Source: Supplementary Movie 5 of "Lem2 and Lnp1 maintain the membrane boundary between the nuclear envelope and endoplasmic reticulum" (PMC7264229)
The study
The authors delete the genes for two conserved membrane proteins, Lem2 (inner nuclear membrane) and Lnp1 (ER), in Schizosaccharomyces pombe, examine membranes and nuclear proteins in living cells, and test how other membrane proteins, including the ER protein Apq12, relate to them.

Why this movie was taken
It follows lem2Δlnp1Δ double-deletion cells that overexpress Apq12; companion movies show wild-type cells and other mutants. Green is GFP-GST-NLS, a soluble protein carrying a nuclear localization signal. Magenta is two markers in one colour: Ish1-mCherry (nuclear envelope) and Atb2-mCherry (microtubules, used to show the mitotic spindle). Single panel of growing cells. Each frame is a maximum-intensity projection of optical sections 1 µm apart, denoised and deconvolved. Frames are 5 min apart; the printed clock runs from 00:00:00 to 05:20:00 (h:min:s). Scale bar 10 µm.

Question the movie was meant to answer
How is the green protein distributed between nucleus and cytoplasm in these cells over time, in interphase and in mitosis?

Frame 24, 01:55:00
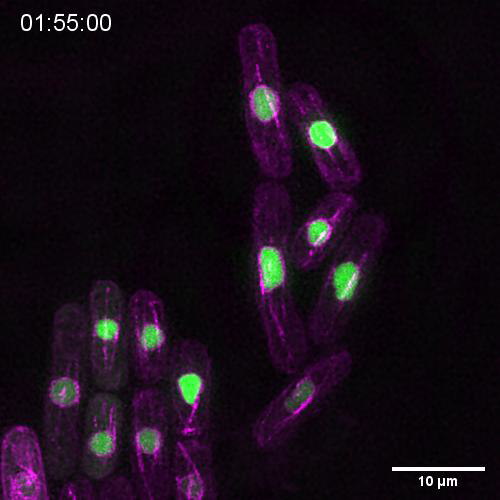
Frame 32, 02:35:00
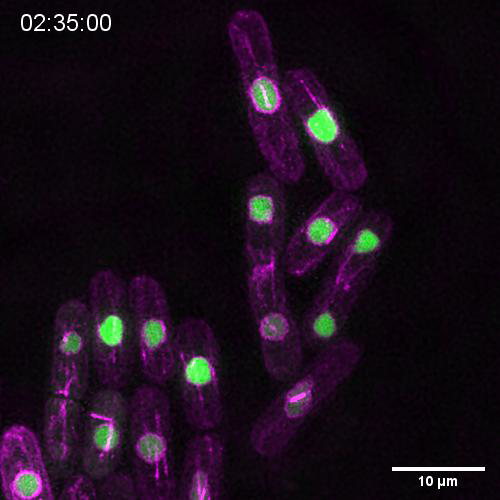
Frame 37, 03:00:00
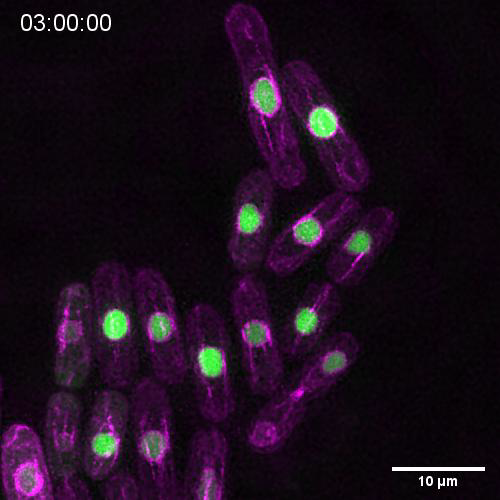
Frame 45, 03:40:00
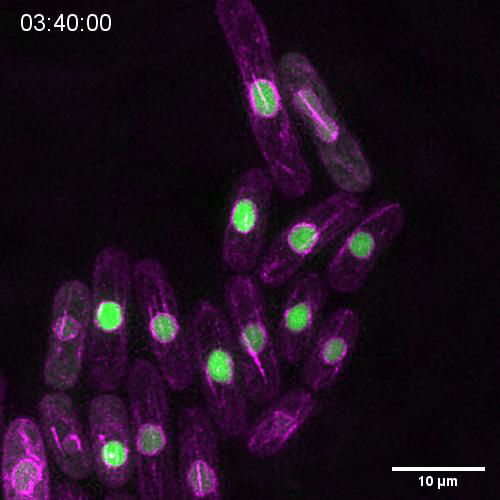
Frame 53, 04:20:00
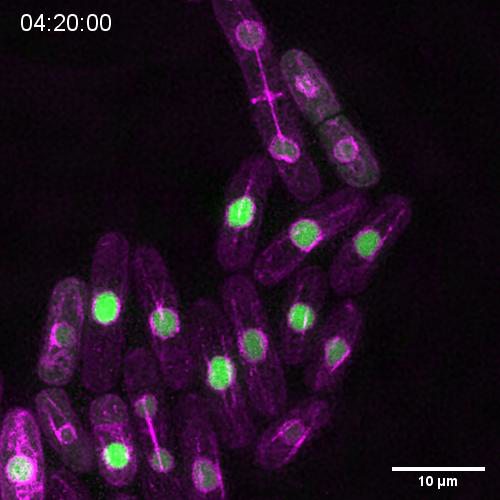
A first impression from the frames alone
Cargo changes sides: one daughter nucleus empties as its sister fills before septation, and stays poor afterwards. Seen: GFP is shared along the elongating nucleus at 02:40. The notes record the lower daughter holding more at 02:45. By 02:50 the upper is filled and the lower is an almost empty Ish1 ring, and it stays empty in a dark cytoplasm past 03:20. Known: until septation both nuclei share one cytoplasm and import from one pool. Inference: each nucleus opens at its own time, so whichever is sealed while the other leaks can take its sister's soluble nuclear protein. Septation then fixes the imbalance. A brief sealing defect could thus become a lasting inherited difference in nuclear protein content between sisters.

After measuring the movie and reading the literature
One sister nucleus fills as the other empties
In one dividing yeast cell with a leaky nuclear envelope, one new sister nucleus lost most of its soluble nuclear protein while the other gained a similar amount within five minutes, and the two daughters were still unequal about two hours later.

The decisive test, following marked molecules from one sister nucleus to the other at short intervals, cannot be done on these movies. Transfer, its route and the role of septation are therefore inferences.

Fission yeast divides its nucleus with the envelope largely intact, and holes at the spindle poles and bridge must be sealed. Cells lacking Lem2 and Lnp1 leak nuclear protein in mitosis, and extra Apq12 does not cure this (source paper).

The reported event is seen. At 02:40 the dumbbell nucleus holds near-equal protein (19.0k and 20.8k). At 02:45 the lower sister has more (10.3k upper, 23.1k lower), mainly because the upper lost protein. At 02:50 the sides are reversed (24.7k, 8.5k) with almost the same sum, and by 03:00 they hold 38.0k and 5.1k. Both envelopes stay visible and the nuclei are unsaturated, so focus or clipping is unlikely. The poor sister refills slowly, to about 43% of its sister by frame 63.

How common is it? Seven of nine usable mitoses in this movie pass 65:35, as do four of four in lem2Δlnp1Δ and two of four in cmp7Δ, against none of five in wild type. Opposite changes within one interval are rarer: five of nine, two of four, one of four (borderline) and none of five. A strong reversal of sides is seen in two of thirteen double-mutant mitoses, the target and one in Movie 1, which goes from 34:66 to 60:40 with sum 611 then 571. The single mutants were viewed, not measured.

Several cells speak against a general rule of transfer. In F one sister fills while the other hardly changes; in I both empty; in J both empty and recover; in C the sum rises. In A the imbalance fades within half an hour. In the target, the upper sister's later gain exceeds the loss from sister and cytoplasm together.

The best reading is that sisters seal out of step while sharing a cytoplasm, so the closed one imports what the open one has lost. In the target this fits the equal and opposite change and the slow later refilling. Bridge flow could explain the first change, and separate leakage and refilling explains other cells.

Fig. 2f,g and Supplementary Fig. 9 already print unequal daughters, without remark in what I read. The source is the closest paper opened; the rapid opposite changes and reversal are what remains new. Supplementary Fig. 4 and several relevant full texts were not opened.

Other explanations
1. Flow through the nuclear bridge (about 15% for the second shift): between frames 33 and 34 the sisters are still joined, so the first change may be within one nucleus. Against, for the second: the spindle is gone by frame 35 and the nuclei are 114 px apart. The markers do not exclude a thin continuous bridge.
2. Separate leakage and refilling, without net sister-to-sister transfer (about 12%): each nucleus loses to and refills from cytoplasm or new synthesis. For: F, E, I and J behave this way. Against in the target: equal and opposite 14k changes in 5 min, while the lower later needs over two hours to gain about 15k. The rates may differ between daughters.
3. Focus, projection or display artefact (about 3%): against, both envelopes stay visible, the target is unsaturated, no repeated frames, whole-frame level steady. The movies are denoised, deconvolved 8-bit projections, so amounts are relative only.
4. Unequal partition at nuclear division as the whole story: rejected, because the dumbbell was near 48:52 and the excess changed side.

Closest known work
Nearest paper opened: PMC7264229, the source (passages and figures). Same: mitotic leakage in these cells, and unequal daughters printed in Fig. 2f,g and Supp. Fig. 9. Left as new: the within-5-min opposite changes and the reversal of sides.
PMC6478680 (keyword search inside only): same genes Lem2 and Lnp1, nuclear size and membrane flow; no match for leak, daughter, asymmetr or anaphase.
Not opened, search listing only: PMC13169360 (Alx1 at a mitotic envelope hole in S. pombe); PMC12889549 (ESCRT-independent envelope assembly, S. japonicus; opening failed, no calls left); PMC11148042 (midregion envelope breakdown in anaphase); PMC4735346 (virtual envelope breakdown in meiosis); PMC8491657 (programmed unequal sibling nuclei in fly neural stem cells). Their visible openings do not describe exchange between sisters, but their full texts could.

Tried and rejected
- Artefacts: focus, saturation, repeated frames, whole-frame brightness do not explain the target.
- Excluded from counts: B (tracker jumped to a neighbour), L (tracking failed), D (a daughter leaves the frame); a check.
- Lasting fixation as a general rule: not supported. In A the poor sister refills from 196 to 637 by frame 17 (80:20 to 55:45). G and I stay within about 39:61 to 57:43. Only the target was followed for over two hours.
- General conserved transfer: not supported; sums change clearly in C, F, I, J and dm4.
- Side reversal as a common event: not supported; 1 of 9 main-movie and 1 of 4 lem2Δlnp1Δ mitoses by the strong test. Dm4 (57:43 to 19:81) and C (46:54 to 74:26) cross from near equality only; G crosses slightly (39:61 to 54:46) and returns.
- cmp7Δ: 2 of 4 unequal (29:71, 21:79), no reversal; bright nuclei saturated, so ratios underestimate. Some wild-type and lem2Δlnp1Δ nuclei (dm1, dm3, dm4) are also saturated; WT2 and WT3 are not and stay within 43:57 to 55:45.
- One lem2Δ daughter looks dim at 04:40, unmeasured, so absence in lem2Δ is not claimed.

